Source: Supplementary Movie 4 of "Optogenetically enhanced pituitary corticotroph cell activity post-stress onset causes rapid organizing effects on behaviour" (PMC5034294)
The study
The authors use bPAC, an enzyme that makes cAMP when lit with blue light, placed in the pituitary corticotroph cells of zebrafish larvae. They test what the activity of these cells does to behaviour around the onset of stress. Blue light serves both as a stressor and as the switch for bPAC.

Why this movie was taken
It shows a control animal, a single 4-day-old bPAC- larva (a sibling without bPAC), swimming freely before, during and after a squared pulse of blue light of 4.4 mW per square cm, delivered as 100 ms flashes at 5 Hz. A companion movie shows a bPAC+ larva. The view is from above, under infrared light, with no fluorescent marker. The round chamber is 10 mm in internal diameter, with an inlet and an opposite outlet for flowing medium and two opposite side channels; which is which is not labelled. There is no clock or scale bar; the pulse times, playback speed and whether the light is visible in the frames are not stated.

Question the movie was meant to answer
How does a larva without bPAC move before, during and after blue light?

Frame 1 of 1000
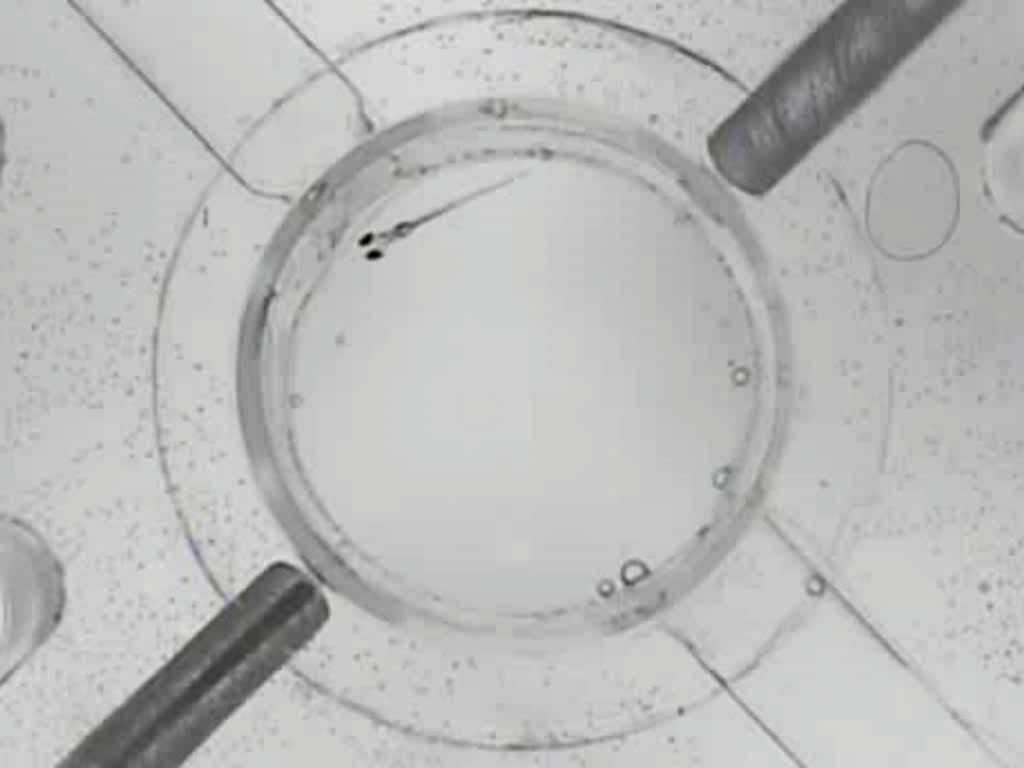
The animal is a single 4-day-old zebrafish larva, already able to swim on its own. At this age larvae are known to move in short bouts: hindbrain and midbrain neurons recruit spinal circuits, which contract left and right trunk muscle alternately, and a glide or rest follows. Light reaches these circuits through the eyes and through photoreceptors deep in the brain, so blue light alone can change locomotion. In other work, stressors also drive hypothalamic CRH neurons, pituitary corticotrophs release ACTH, and the interrenal cells make cortisol over minutes. In bPAC+ siblings, blue light would raise cAMP in the corticotrophs and boost that output. This larva lacks the enzyme, so any response must come from its own light-sensing and stress pathways, the baseline for judging bPAC. Neither cAMP nor hormone can be seen here; movement is the only readout.

The larva now lies near the chamber wall, head toward it, its two heavily pigmented eyes well formed and its thin tail trailing almost straight. With no bend along the trunk, it is probably resting or gliding between bouts, though one frame cannot separate these. Nothing in the frame shows whether the light is on; this is presumably the period before the pulse.

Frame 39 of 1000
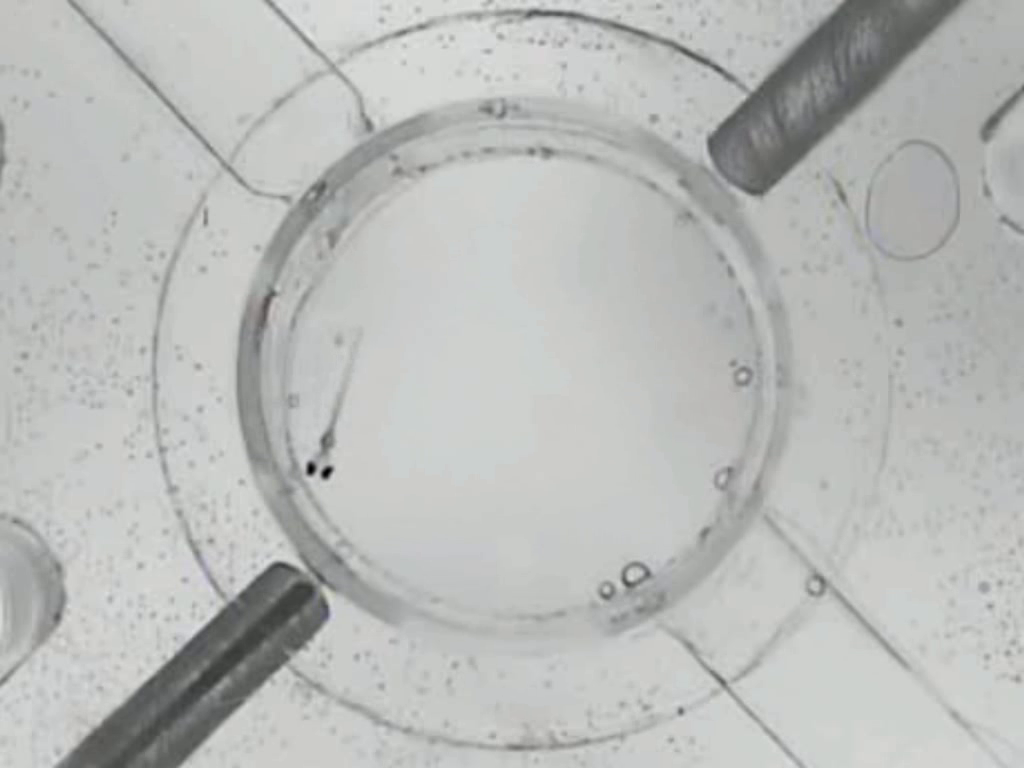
The larva is swimming spontaneously along the chamber wall in discrete bouts, as its earlier straight posture suggested. It first turns right by about 40 degrees toward the wall and nearly rests there, then swings back left by about 90 degrees over two stronger bouts and advances along the edge. Its head and trunk blur at the fastest moments. A short final bout adds little, and it ends about one and a half body lengths from its start.

Each turn probably reflects a brief one-sided bias in the descending drive to the spinal circuits, so trunk muscle on one side contracts more strongly, while alternating contractions supply thrust. Individual tail beats are not resolved. Following the edge could reflect thigmotaxis, the wall preference known in larvae, or simply the geometry of a chamber about three body lengths wide; medium flow might add drift. Nothing marks light onset, so these bouts cannot be assigned to a blue-light response and are best read as likely baseline.

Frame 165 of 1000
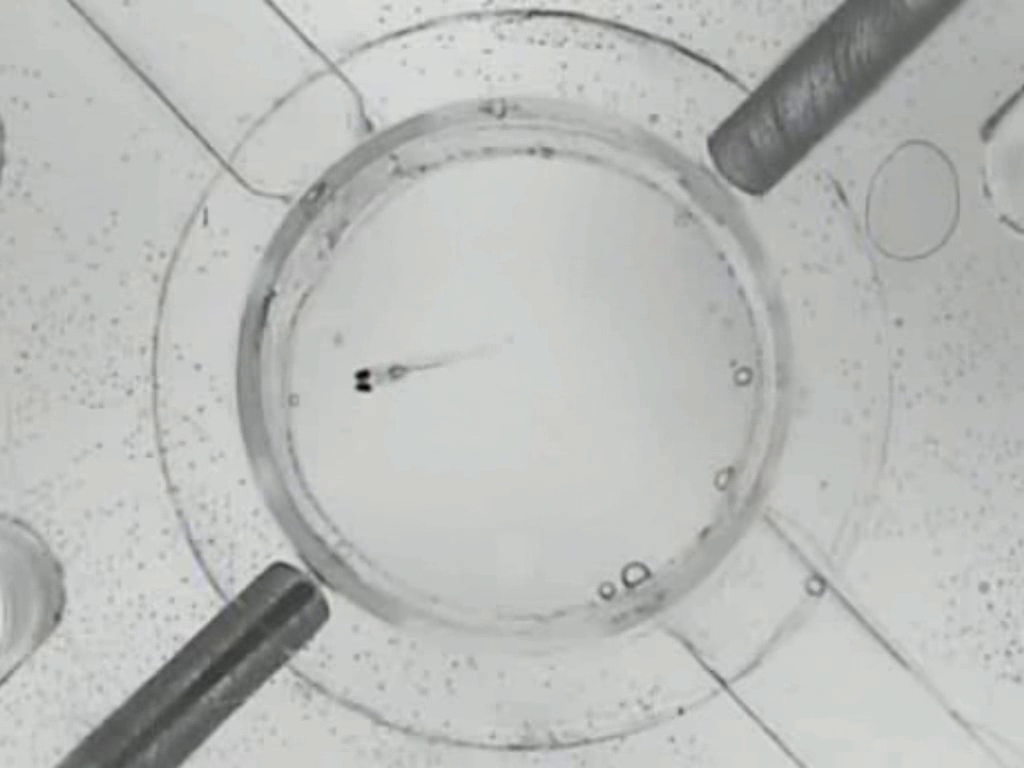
The larva is still exploring in bouts, now ranging much more widely and turning repeatedly to its left. It leaves the wall, curves across the open chamber, meets the opposite wall, follows it partway, then turns back into the interior. About nine bouts carry it some seven body lengths and swing its heading left by roughly 300 degrees; only one small bout, at the far wall, turns it right. Between bouts it glides or rests with its trunk straight.

In other work, larvae chain turns to the same side because of an anterior hindbrain region whose left and right halves are active in alternation and may inhibit each other (PMC4841782). Such a state could explain this run. That study, however, counted only turns at least 1 cm from a wall, which is impossible in this 10 mm chamber, so the curved wall may have guided many of them. The last displacement, about one body length sideways to an almost unchanged heading, is too abrupt to follow: an unresolved burst or missing frames could explain it. Crossing the middle weakens strict wall-following. With light onset unmarked, the larger excursions cannot be assigned to light.

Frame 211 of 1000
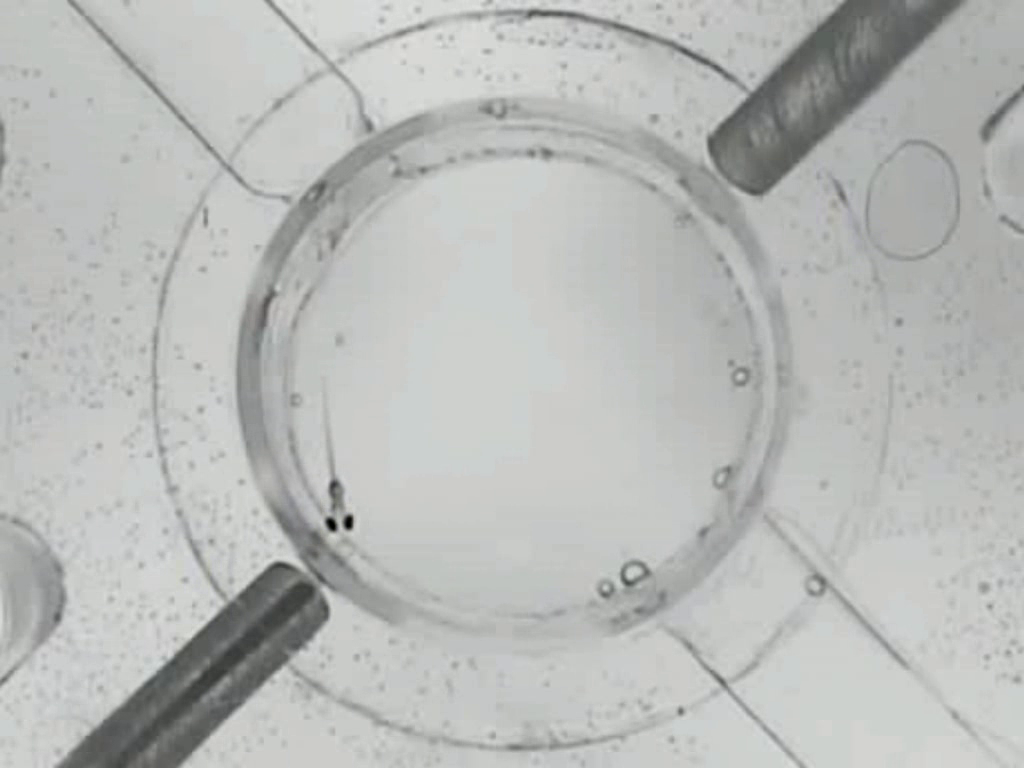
The larva continues to swim in discrete bouts, now shorter ones, and both bouts again turn it left. At first it stays almost in place, its body swinging only slightly to the right, probably the end of a glide or a weak corrective movement. It then turns left by about 40 degrees and moves roughly half a body length to the wall. There it rests, straight and with its head at the edge, across three sampled frames, before another left turn of about 55 degrees sends it along the wall. Its stillness during that rest suggests that medium flow contributes little drift here.

The repeated left turns fit the persistent hindbrain bias suggested earlier, but the wall is an alternative for the second. Contact or near-wall water flow, sensed through trigeminal endings or lateral-line hair cells, could have steered the larva along the edge. No startle-like bend is captured, though one could fall between samples, and nothing ties these bouts to blue light.

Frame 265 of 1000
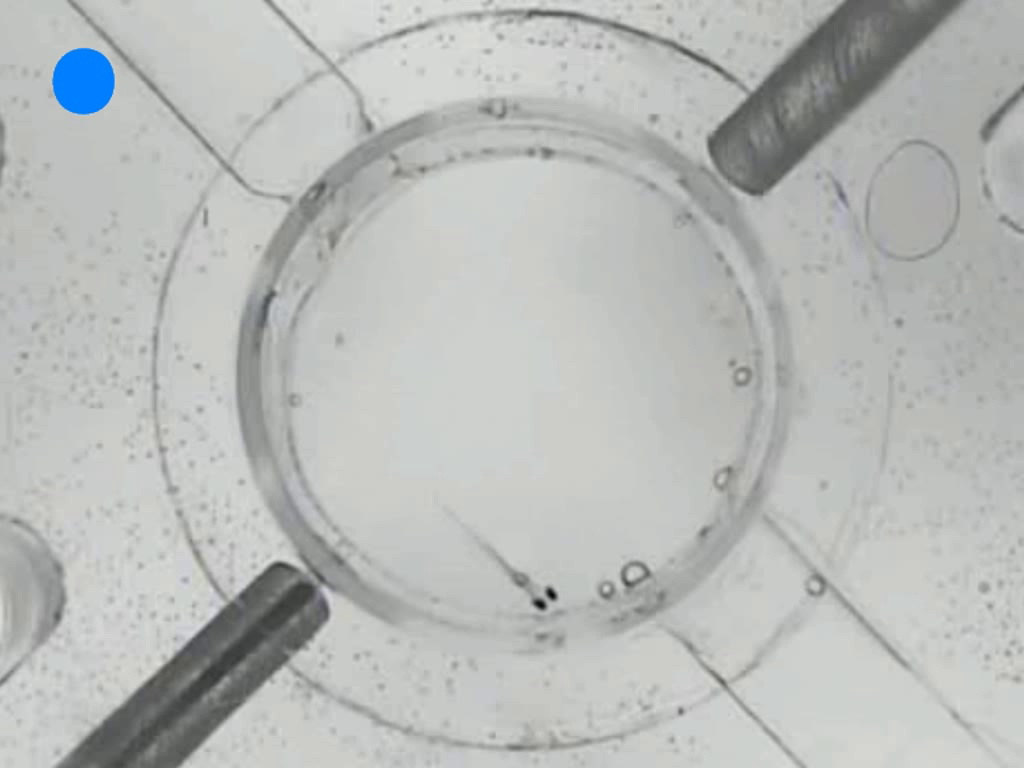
The larva appears to pass from its baseline into the blue-light pulse with no immediate burst of swimming. Two more left bouts, of about 45 and 25 degrees, first carry it roughly one and a half body lengths along the wall, and it comes to rest. It then pivots right by about 15 degrees around its nearly stationary head, its tail blurred by a beat, just before a disc added to the movie becomes visible and fades in, presumably marking light on. With the disc full, it stays almost still apart from a faint twitch. If that reading is right, the earlier bouts and wide excursions were spontaneous, not responses to light.

The right pivot ends the run of left turns, so any hindbrain bias has weakened or switched. Because it begins before the disc can be seen, a spontaneous correction near the wall is the simplest reading, although the true light onset need not match an added fade. In other work, larvae filmed under infrared light move less just after blue light comes on and release cortisol within minutes, with or without bPAC (PMC3644639). The stillness fits that, but the larva was already resting at the wall.

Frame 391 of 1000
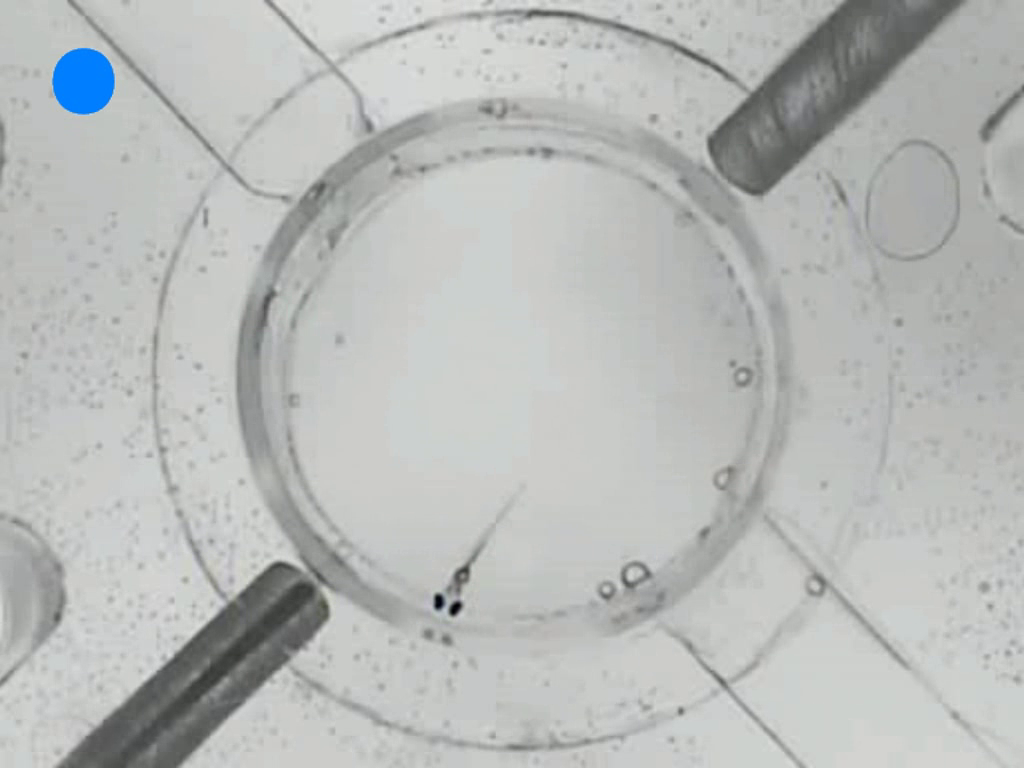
With the marker disc full and the light presumably on, the larva keeps making bouts but they barely move it. It starts bouts about as often as before the light, yet a typical one shifts its head less than a fifth of a body length instead of about two thirds. It covers only about two body lengths, against more than six in any equally long stretch before the light. It veers left by about 15 degrees, then swings right in two small bouts, partly back left, and right again, ending roughly three-quarters of a body length back along the wall. In several bouts the tail blurs while the head stays at the edge, so the tail is beating with little progress.

The mixed sides support the earlier idea that the left bias has lapsed. Reduced travel just after light onset agrees with other work, where a blue pulse first cuts locomotion in larvae with and without bPAC, read there as fear-related (PMC3644639). Here the cut is in distance per bout, not bout rate. A larva pushing head-first against the wall could also gain little ground, so suppression by light is likely but not proved. No escape swimming is evident.

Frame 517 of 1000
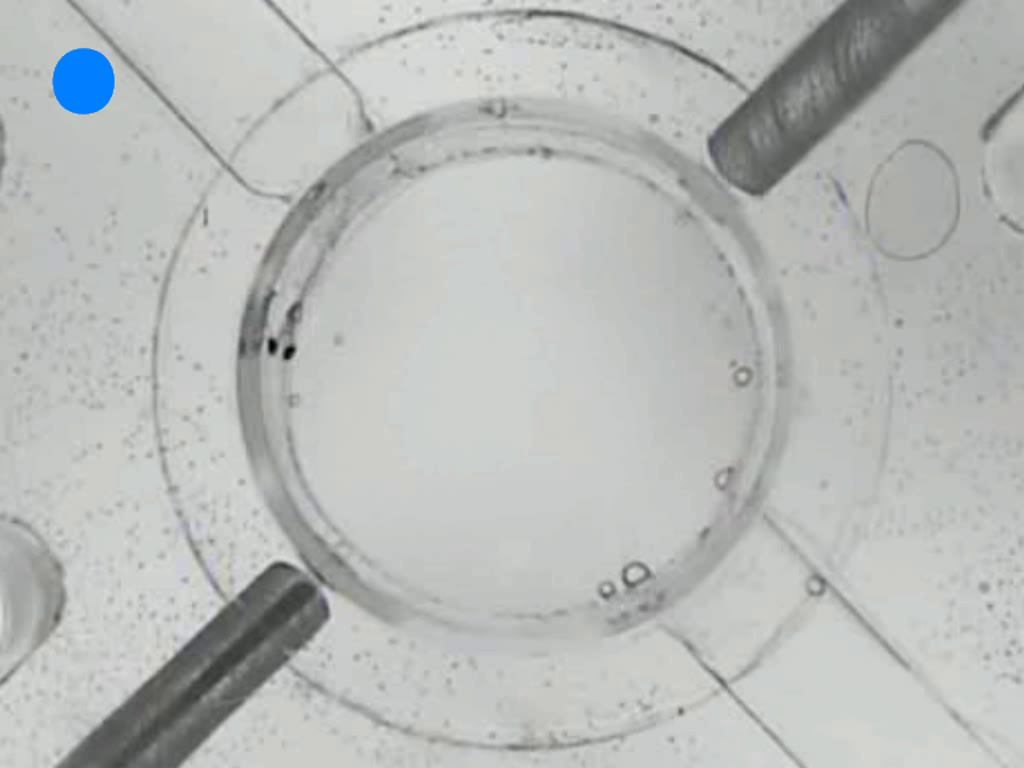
The larva switches from small movements at the wall to strong, sustained travel while the marker disc stays full and the light is presumably on. It turns left by roughly 125 degrees over its first few bouts, then keeps the wall on its right for over three-quarters of a circuit, about eight body lengths in all. Around thirteen bouts drive it, about one every ten frames, more frequent than before the light and each somewhat shorter, except for two long ones early in the circuit.

Low displacement therefore belonged only to the start of the pulse. The recovery could be adaptation of the photoreceptor pathways to steady flashing, or simply the larva freeing itself from a head-on position at the wall. In other work, larvae in the light swim in short, frequent bouts compared with those in the dark (PMC13678715), which resembles this pattern; its own stress signalling might also contribute. Distance alone proves no activation, since the larva ranged almost as far before the light. The left turns need not mean a renewed hindbrain bias, because the curved wall imposes that direction. Wall-hugging could be stress-related thigmotaxis, but the larva had already settled at the wall before the disc appeared.

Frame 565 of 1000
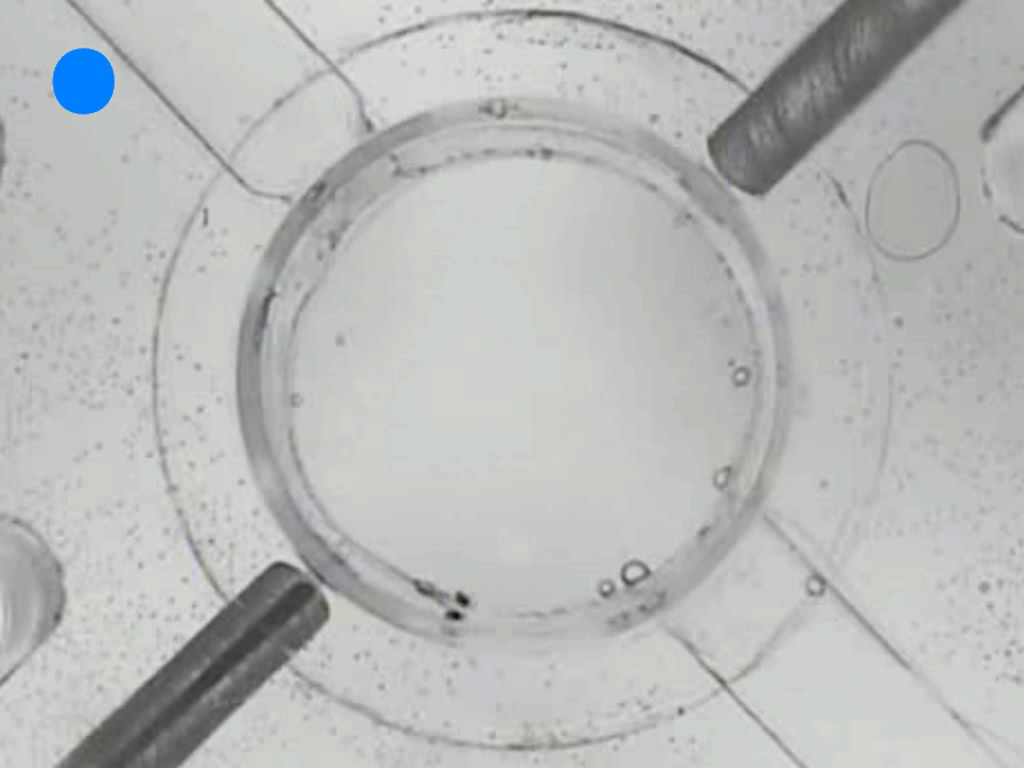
The larva keeps travelling along the wall while the marker disc stays full and the light is presumably on, so the active state of the previous interval persists. Four bouts, roughly ten frames apart, each end in a near-stop before the next begins. Spinal drive is therefore still delivered in discrete packets, with short glides between, and not as continuous swimming. The larva covers a little over two body lengths with the wall on its right.

Its heading swings left by roughly 70 degrees, close to the arc of wall it follows. The turning therefore needs no left hindbrain bias: small corrections guided by touch, lateral-line or visual input from the wall could produce it.

Frequent bouts of about half a body length still fit the way larvae swim in light, though a long spontaneous spell remains possible. The larva's own stress signalling may contribute, but nothing here reports it. The pace is a little below the preceding circuit and similar to baseline. No escape-like bend is visible.

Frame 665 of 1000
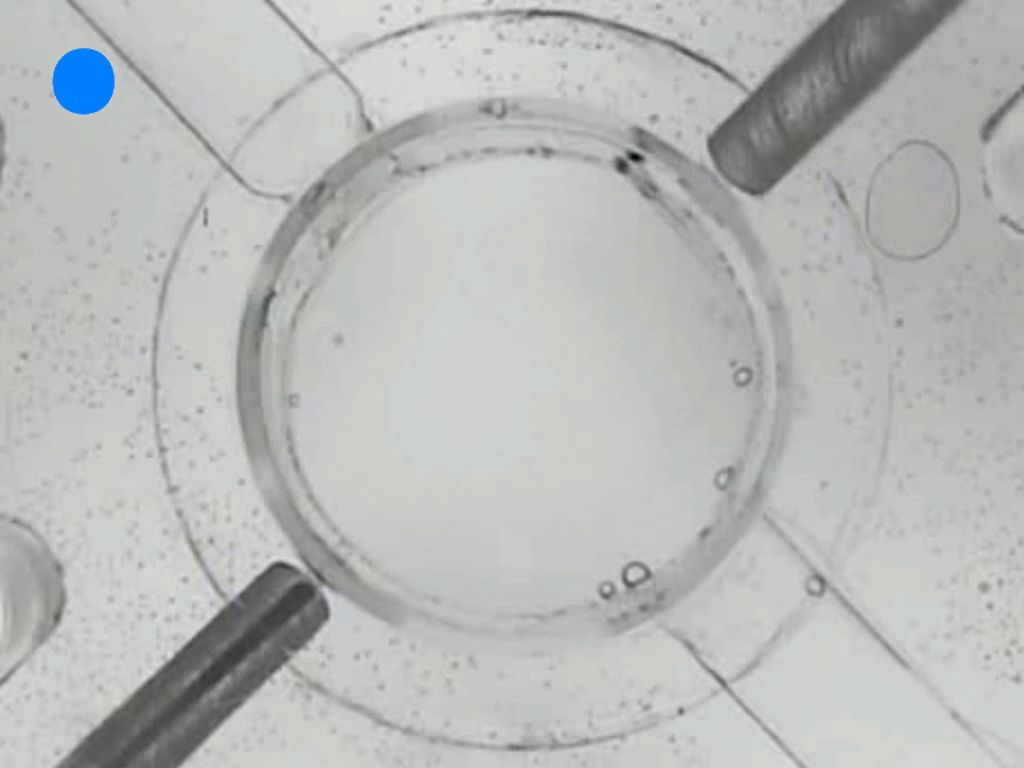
The larva stays in its active swimming state under the presumed blue light and keeps circling with the wall on its right, covering nearly five body lengths, a little under half a circuit. About eleven bouts carry it, one every nine frames or so, each typically only 0.4 body lengths against 0.7 before the light; one, midway, is twice as long. Most end in a near-stop, so the larva rests briefly and often.

Its heading turns left by roughly 160 degrees, matching the arc of wall, so the wall still explains the direction. Since leaving its early-pulse position, the larva has made about one and a half circuits without crossing the interior, unlike the baseline loop. What has changed most is the make-up of swimming: travel per unit time is close to baseline, but built from more frequent, shorter bouts. That matches the contrast between lit and dark larvae in other work (PMC13678715) and favours an effect of light on the bout-generating circuits. The wall alone is a weaker explanation, because bouts along it before the light were longer. Stress-related thigmotaxis may add to the wall-keeping, although that began before the disc appeared. Whether bouts lengthen again after light-off will be a useful test.

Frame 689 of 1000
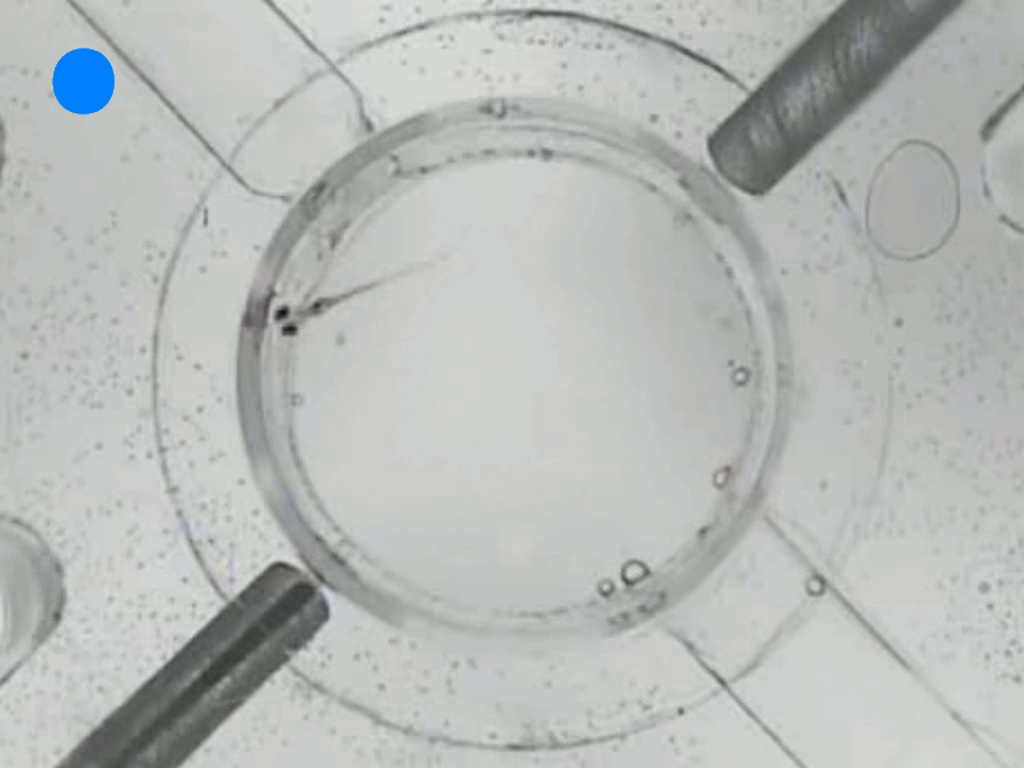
The larva pauses, then leaves the wall in a fast bout while the marker disc remains full, so the presumed light no longer coincides with unbroken wall-following. It first glides to near rest at the edge with its trunk straight, its advances shrinking almost to nothing. It then turns left by about 60 degrees and moves roughly one body length into the chamber, its eyes and trunk blurred by speed. A shorter step follows, then a longer one on nearly the same heading that brings its head to the wall again, perhaps driven by a second bout.

The turn probably reflects brief left-biased descending drive, followed by symmetrical tail beating. Wall contact could have triggered it, but the wall did not guide the straight run across open water. My case for light-driven thigmotaxis is therefore weaker. Light-driven arousal remains plausible, although rest followed by a vigorous bout also fits baseline swimming.

